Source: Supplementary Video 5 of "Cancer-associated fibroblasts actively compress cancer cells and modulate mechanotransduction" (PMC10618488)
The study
The authors ask how cancer-associated fibroblasts (CAFs) interact mechanically with cancer cells, using mouse tumours, cocultures on soft gels and force measurements.

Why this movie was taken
It is part of the basic description of the coculture, with no drug or knockdown stated. Primary cancer cells from patient-derived colorectal tumour xenografts were patterned as a circular cluster (150 µm radius stencil) on a flat, collagen I-coated polyacrylamide gel (11 kPa in the standard setup), and CAFs from xenografts were seeded around them. Left: DIC image; the solid red line outlines the cancer cell cluster and a dashed red line, where drawn, the contour traced on the CAFs. Right: the same field with arrows for the traction the cells exert on the gel, calculated from displacement of beads in the gel; arrows show direction, colour shows magnitude (blue 0 to dark red 400 Pa). The black line is the cluster boundary. Clock in hh:mm, 00:30 to 36:00 in the frames seen. Scale bar 100 µm.

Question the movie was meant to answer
Where, how strongly and in which direction do the cells pull on the gel relative to the cluster boundary, and do the tractions and the cluster's outline change over time?

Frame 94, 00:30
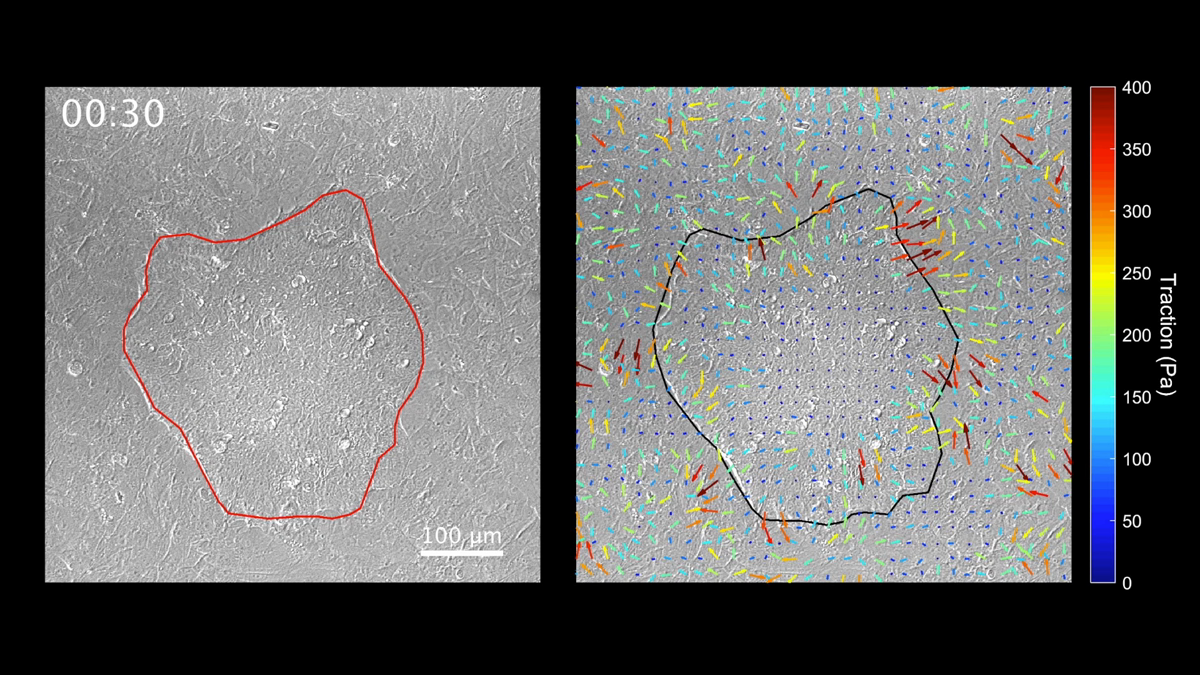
This coculture sets two contractile cell populations against each other: an epithelial island of colorectal cancer cells, held together by cell-cell adhesions, and elongated CAFs packed around it. In both cell types, actomyosin pulls on the collagen-coated gel through integrin adhesions, and neighbouring cells can also load each other directly. The traction map reports only the force reaching the gel, so compression carried between cells must be inferred. The experiment asks whether the CAFs, acting together, come to squeeze and reshape the cluster.

At 00:30 the boundary pulls the gel away from the cluster. Outward tractions, reaching about 400 Pa, dominate along the right flank, the upper border and the upper-left and lower-left margins; about four in five of the strong border arrows point outward, and only small stretches run along the edge or inward. A spreading epithelial edge usually pulls the gel inward, so border CAFs are probably drawing the gel toward themselves, perhaps with processes reaching over or under the rim, although cells cannot be assigned to individual arrows here. Directions vary among CAFs farther out. The interior barely pulls on the gel, mostly below about 100 Pa, as expected if forces balance between attached neighbours. The lobed cluster is about 360 by 390 µm, wider than its 300 µm stencil, so its cells have probably spread since patterning.

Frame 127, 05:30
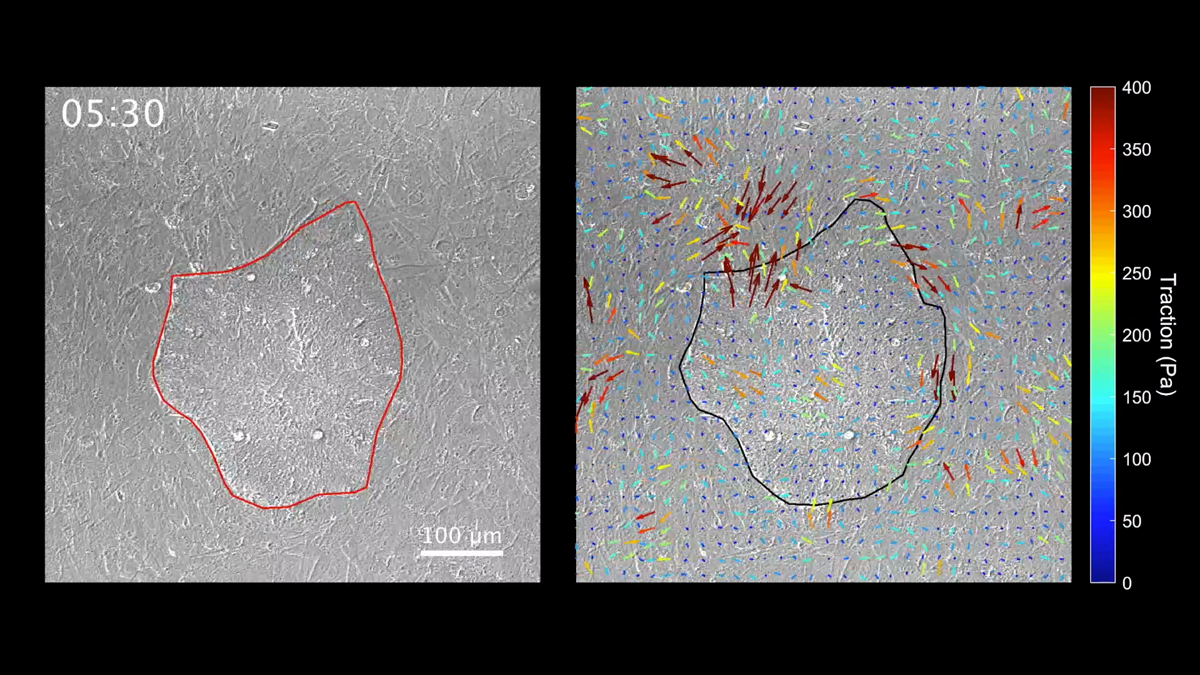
The cluster is now giving ground while the outward pull at its border fades. Its width has fallen from about 360 to 300 µm, its height only slightly, and its outlined area by about a quarter, with the largest retreat on the left flank and its upper shoulder. The two panels' tracings differ a little, so only this overall shrinkage is secure. Summed around the border, the net outward pull has dropped to roughly a quarter of its starting level, so the cluster shrinks before any net inward pull on the gel exists.

A strong contractile focus formed at the concave upper edge by about 01:30 and persists, saturating the 400 Pa scale. Arrows just inside the edge point outward and many outside point back, so the gel is gathered toward a site by the border. This convergence suggests a group of CAFs shortening there, perhaps with some processes reaching over or under the edge cells. Such a focus is itself under tension, so it shows local contraction near the border and not, on its own, compression of the cancer cells.

Right-flank tractions still point outward at the upper and lower parts but run along the edge between them. The interior stays weak apart from scattered 200–300 Pa patches, and force is not yet uniform around the cluster.

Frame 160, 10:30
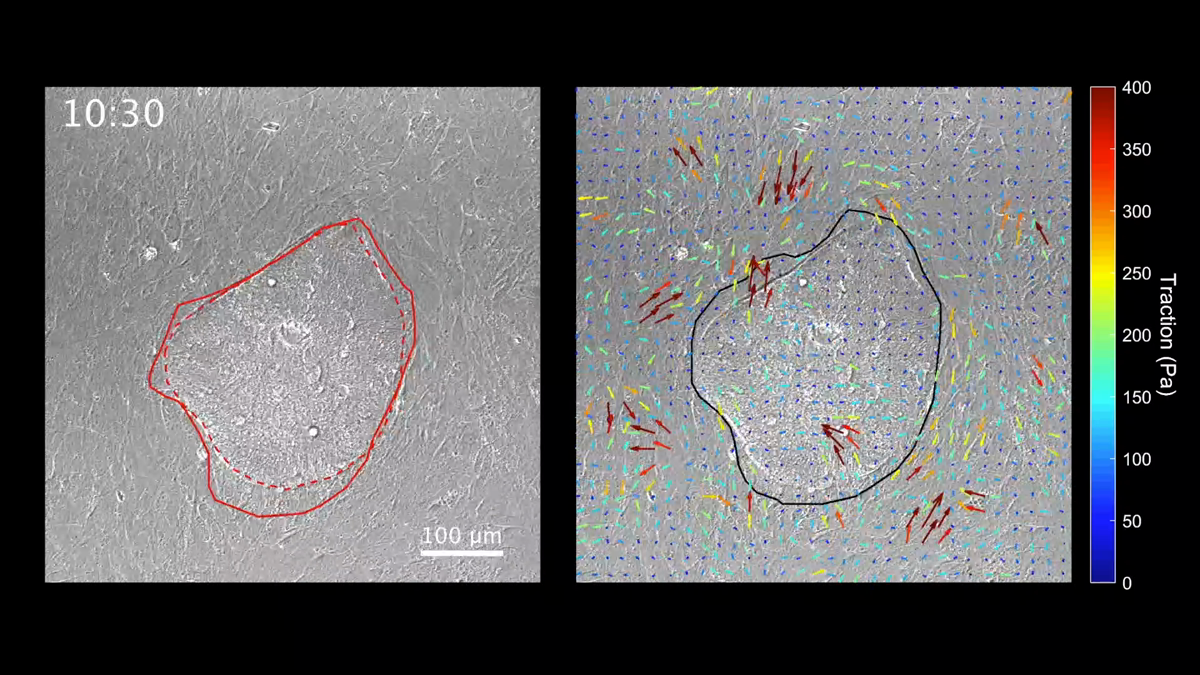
The border's outward pull has now gone, and CAFs are probably creeping over the cluster's rim and joining into a ring. From 09:00 a CAF contour is traced, about 290 by 320 µm at first and mostly inside the cancer boundary, lying about 35 µm inside at the lower end and closer elsewhere, while smooth curved lines appear in DIC along the upper-left and lower-right margins. Cancer cells outside that contour would then lie partly beneath the CAFs. The cancer outline itself stays at roughly 300–320 by 350–360 µm, so the early shrinkage has not clearly continued.

Summed around the border, outward and inward tractions have come to balance since about 07:00: the small upper focus still pulls outward, while the lower end has begun to pull toward the cluster. The border also pulls less hard overall. The upper focus remained strong until 08:30, dropped by 09:30 and is now confined to a smaller patch; the right flank relaxed to mostly 150–250 Pa, largely along the edge. CAFs linked end to end could carry tension through the ring and press inward at its curves without gripping the gel, though weaker local contraction or lost adhesions would look similar. Strong patches persist among outer CAFs, and another, pointing toward the cluster's centre, has strengthened inside the cluster; its source is unclear.

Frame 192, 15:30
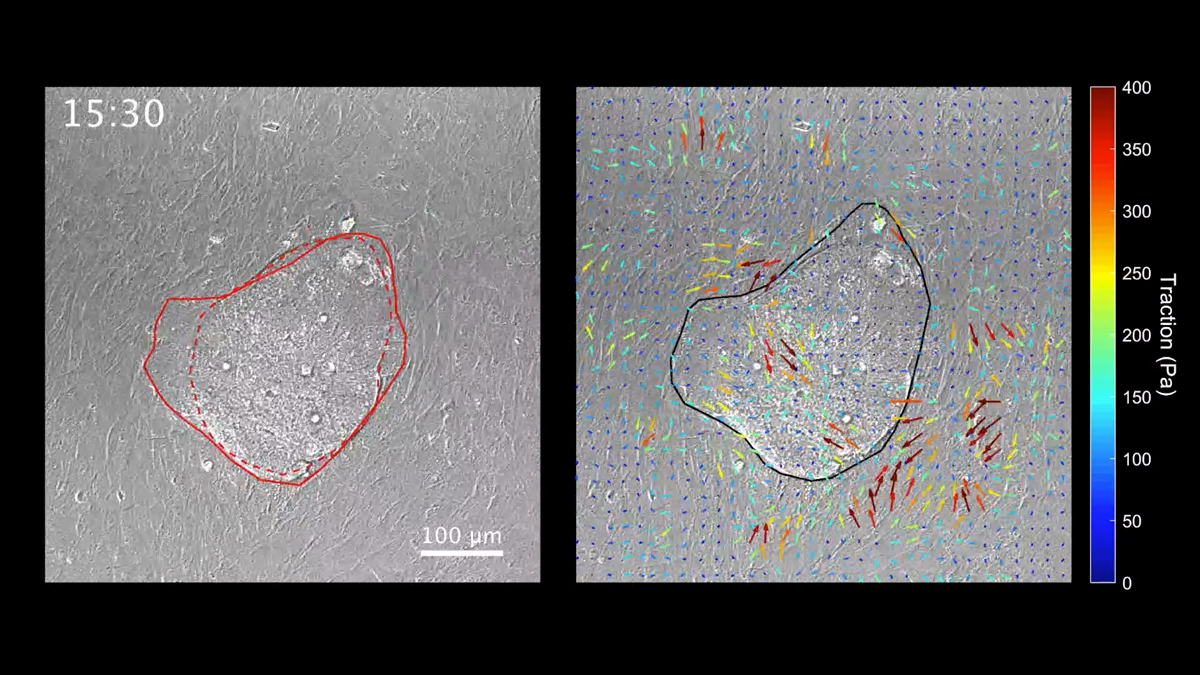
The CAF ring is closing, and the border has switched to pulling the gel toward the cluster. The CAF contour narrows from about 285 to 240 µm and shortens from about 315 to 280 µm, so the area it encloses falls by roughly a fifth. From about 11:00 the summed border traction is clearly inward and grows. The lower end leads: from 12:00–13:00 a band of tractions reaching 400 Pa builds just outside it, mostly pointing toward the cluster, and after 13:30 the lower cancer edge retreats by roughly 30–40 µm, mostly back to the CAF contour. A CAF arc under tension, anchored to the gel outside, would produce inward tractions while pressing on the cells inside. Cancer cells contracting or losing adhesion could look similar.

The other sides differ. The cancer outline's width stays near 315 µm while the left CAF contour moves to about 55 µm inside it, suggesting that the CAFs overlap more of that lobe. The upper focus revived by 13:00, keeping a local convergent pull at that border, and weakened again by 15:30. Inside the upper left, inward tractions have strengthened to 300–400 Pa, from either cancer cells or invading CAF processes.

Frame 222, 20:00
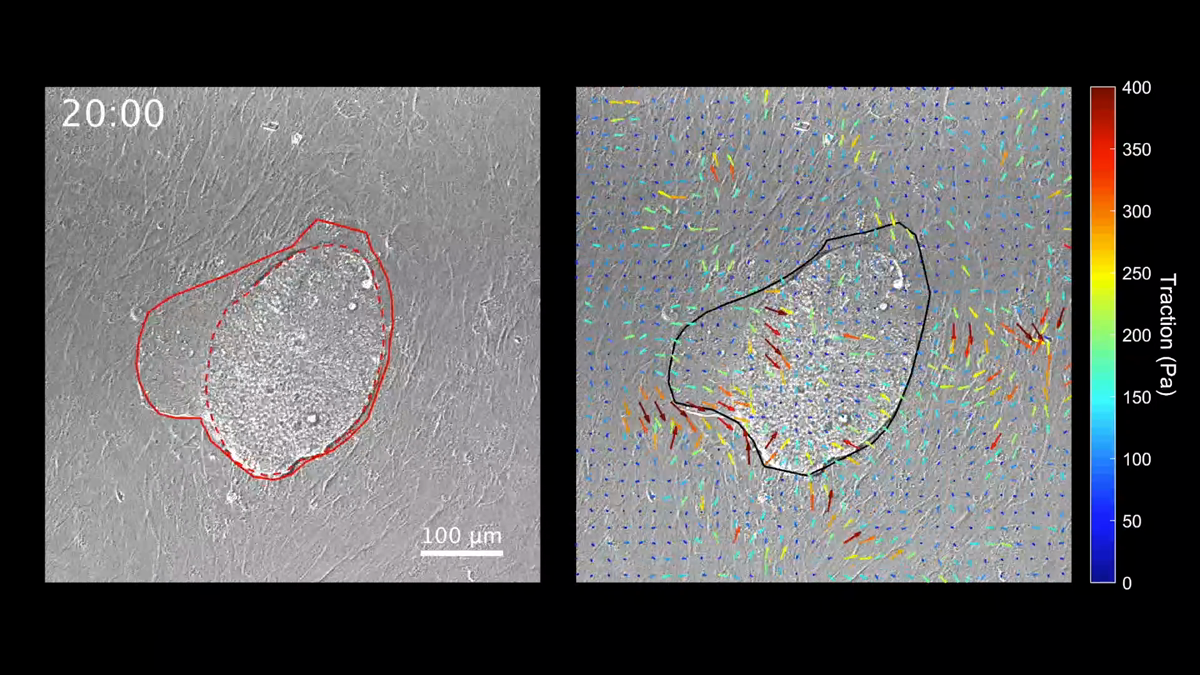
The CAF contour is tightening into a smooth oval and separating the cluster into a constricted core and a flat lobe. It narrows from about 240 to 215 µm, mainly from the left, with little change in height. The cancer outline stays near 310 µm wide because the left lobe remains spread, now reaching about 85 µm beyond the CAFs' contour. The granular core beside this smoother lobe is probably thickening as its cells are crowded, though DIC gives no height; in the same study's fluorescent coculture, the ring closes over cancer cells, leaving a thick core beside a thin layer covered by CAFs.

The inward pull has spread: by 20:00 the summed traction points toward the core on all sides, though weakly at the top and right. Tractions of 300–400 Pa lie along much of the left contour, and a new focus builds at the lower-left notch from 17:30. This favours CAFs pulling across the lobe, gripping the gel through gaps or hauling on cancer cells beneath; contraction by the cancer cells themselves remains possible.

The lower cancer margin is traced about 25–35 µm farther out around 17:00 and back again by 18:30, as upward tractions return below it. Either its earlier retreat was briefly reversed or a thin margin was retraced; the CAF contour there did not follow. The upper focus has faded, leaving inward pull uneven around the ring.

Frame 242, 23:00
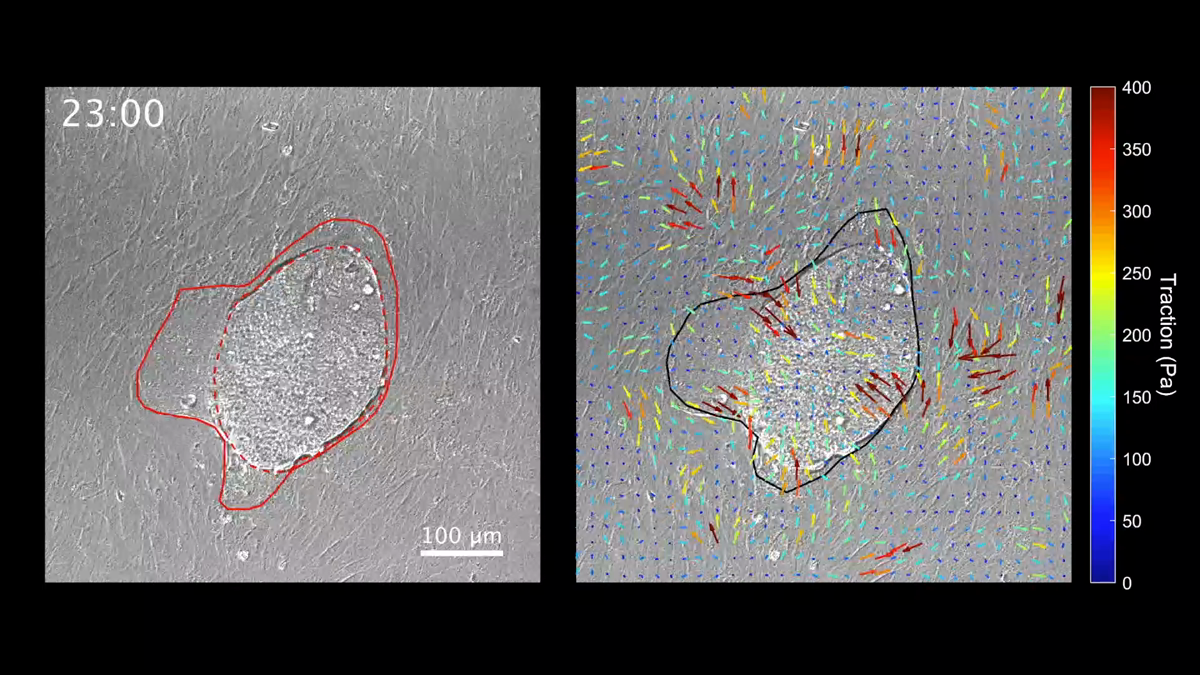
The contractile shell is now gripping the core from several sides. Tractions pointing toward the core strengthen where the left lobe meets the upper border, reaching about 400 Pa by 23:00. The lower-left focus peaks near 20:30, then weakens but persists. A new saturating patch, absent at 20:00, builds on the lower-right flank after 22:00, pointing inward, with CAFs farther out on the right also pulling toward the cluster. Summed around the border, the inward pull is as strong as at any time so far.

The CAF contour itself barely tightens (about 215 to 210 µm wide, with about 4% less area inside), so stronger grip has not yet brought comparable constriction; the packed core probably resists.

The cancer outline dips into a notch at the upper-left border from about 20:30 and gains a lower-left lobe, 20–45 µm long, between 22:00 and 22:30. The cell texture at these places changes much less than the tracing, so neither the notch nor a squeezed-out or crawling lobe is secure: thin cells overlapped by CAFs are hard to outline here. The left lobe stays spread and pulls weakly, so it has not been drawn in.

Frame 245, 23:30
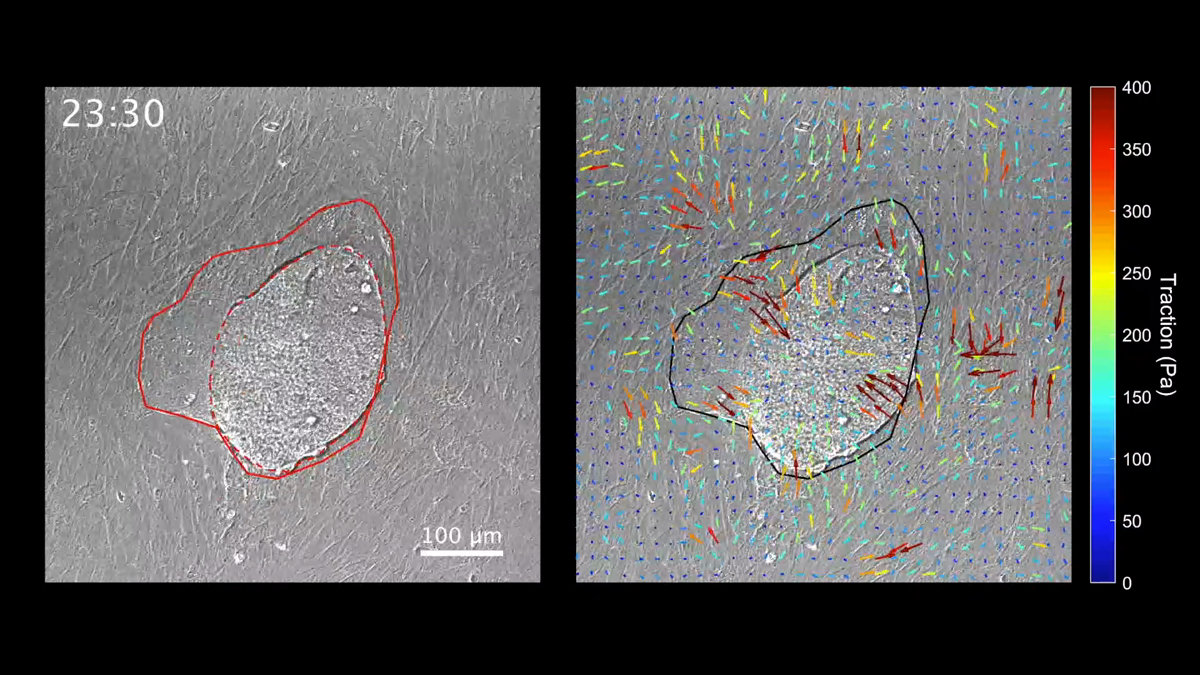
The CAFs keep their grip on a core that does not visibly yield in this half hour: inward tractions near 400 Pa persist at the upper-left and lower-right flanks, while the CAF contour stays about 210 µm wide. Adhesions that stay loaded with so little constriction suggest that CAF tension is roughly balanced by the packed core and the gel. The lower-left focus eases again, so contraction is being adjusted locally rather than all around the ring.

The cancer outline changes far more than the cells visibly do. It fills the upper-left notch by roughly 45 µm and drops the lower-left lobe, yet the DIC texture and the tractions around the notch are nearly unchanged. About 90 µm/h would be very fast for an epithelial edge, so the tracer has probably reinterpreted thin, overlapped margins, though a quick lobe retraction is possible. The inward tractions themselves remain secure.

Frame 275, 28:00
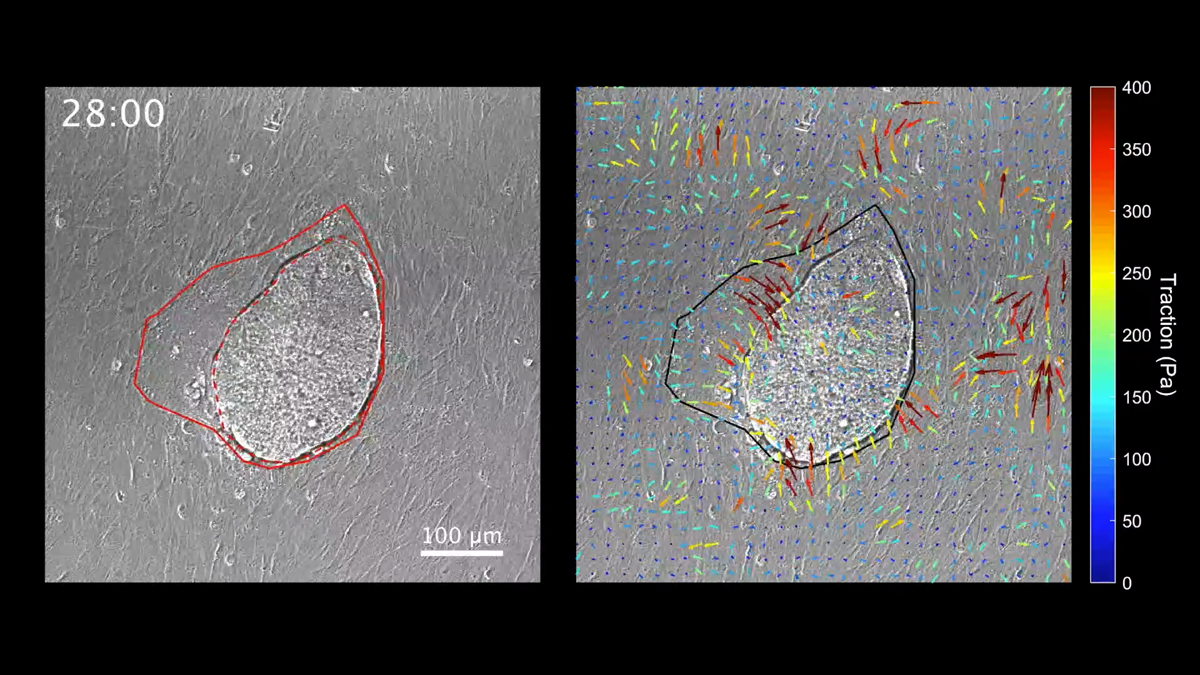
The CAF ring is shifting its anchorage to the core's perimeter, so inward pull now follows the border more closely, and it goes on closing slowly from below. On the lower-right flank, the 400 Pa focus lay beneath the core at 23:30, reached its edge by about 25:00–25:30 and now sits just outside, roughly 40 µm farther out and weaker. The edge itself moved much less, so adhesions have probably been lost inside and loaded outside, where CAFs are the likelier source; cancer cells lifting off the gel could contribute. From about 24:30–25:00, strong inward tractions persist at the lower end, and by 28:00 moderate ones extend from there along the lower-right margin. The lower end of the CAF contour rises by about 10 µm over the same hours.

The upper-left grip holds near 400 Pa, while the lower-left focus strengthens and then fades. The CAF contour stays about 205 µm wide, but the area inside it falls by roughly 7%, so the core yields a little to sustained grip. Its sharper DIC rim fits, but cannot prove, a steeper core. The flat left lobe remains spread. The upper outline's dip at 27:00 and return by 28:00, over persistent granular texture, looks like retracing rather than retraction.

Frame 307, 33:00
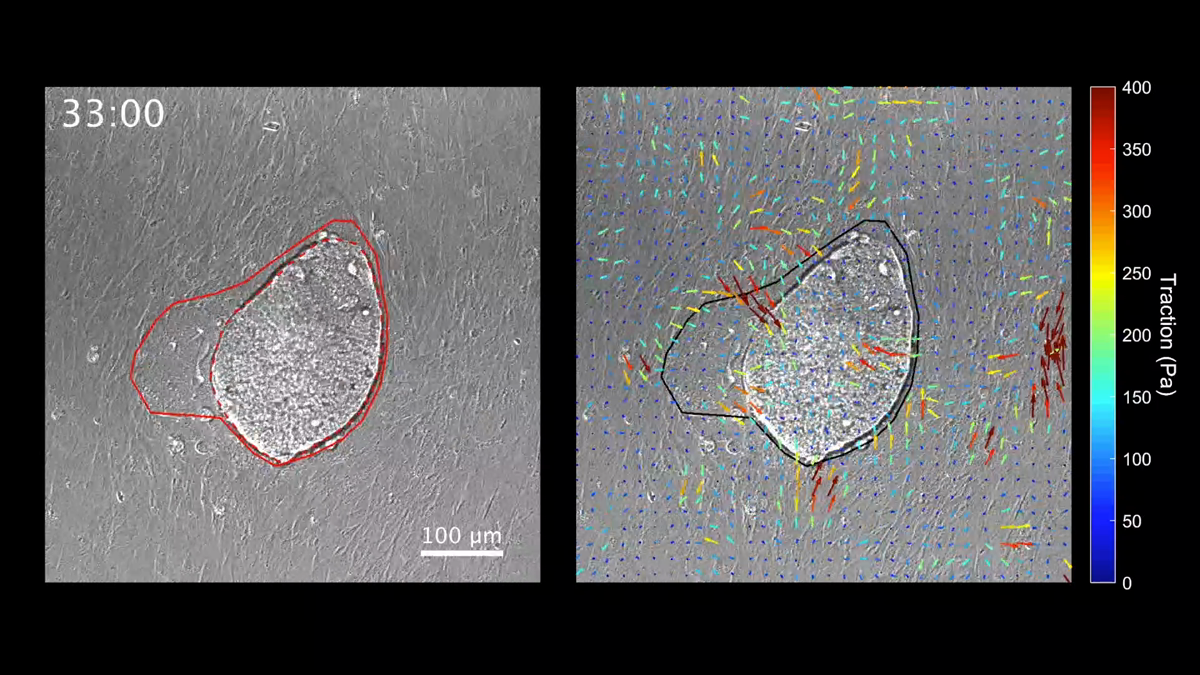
The CAFs keep loading the core, but the force moves from site to site and the ring does not close further. The upper-left grip stays near 400 Pa, although its patch is narrower by 33:00. The lower-left focus rises to about 400 Pa at 31:00–32:00 and then eases. At the lower-right flank, strong inward pull weakens and turns partly along the edge. This fits CAFs renewing contraction and adhesions locally while tension is shared around the ring.

The CAF contour remains about 208 by 277 µm, so the core still resists. At the upper-left shoulder, the cancer outline has withdrawn roughly 20–35 µm while the traction focus held its position, so the focus now straddles the border. That makes CAFs its likelier source, though thin, repeatedly retraced margins keep this tentative. The flat left lobe remains spread.

Leftward tractions of 300–350 Pa also appear inside the right edge from 31:00. Cancer cells or CAF processes beneath them could generate these.

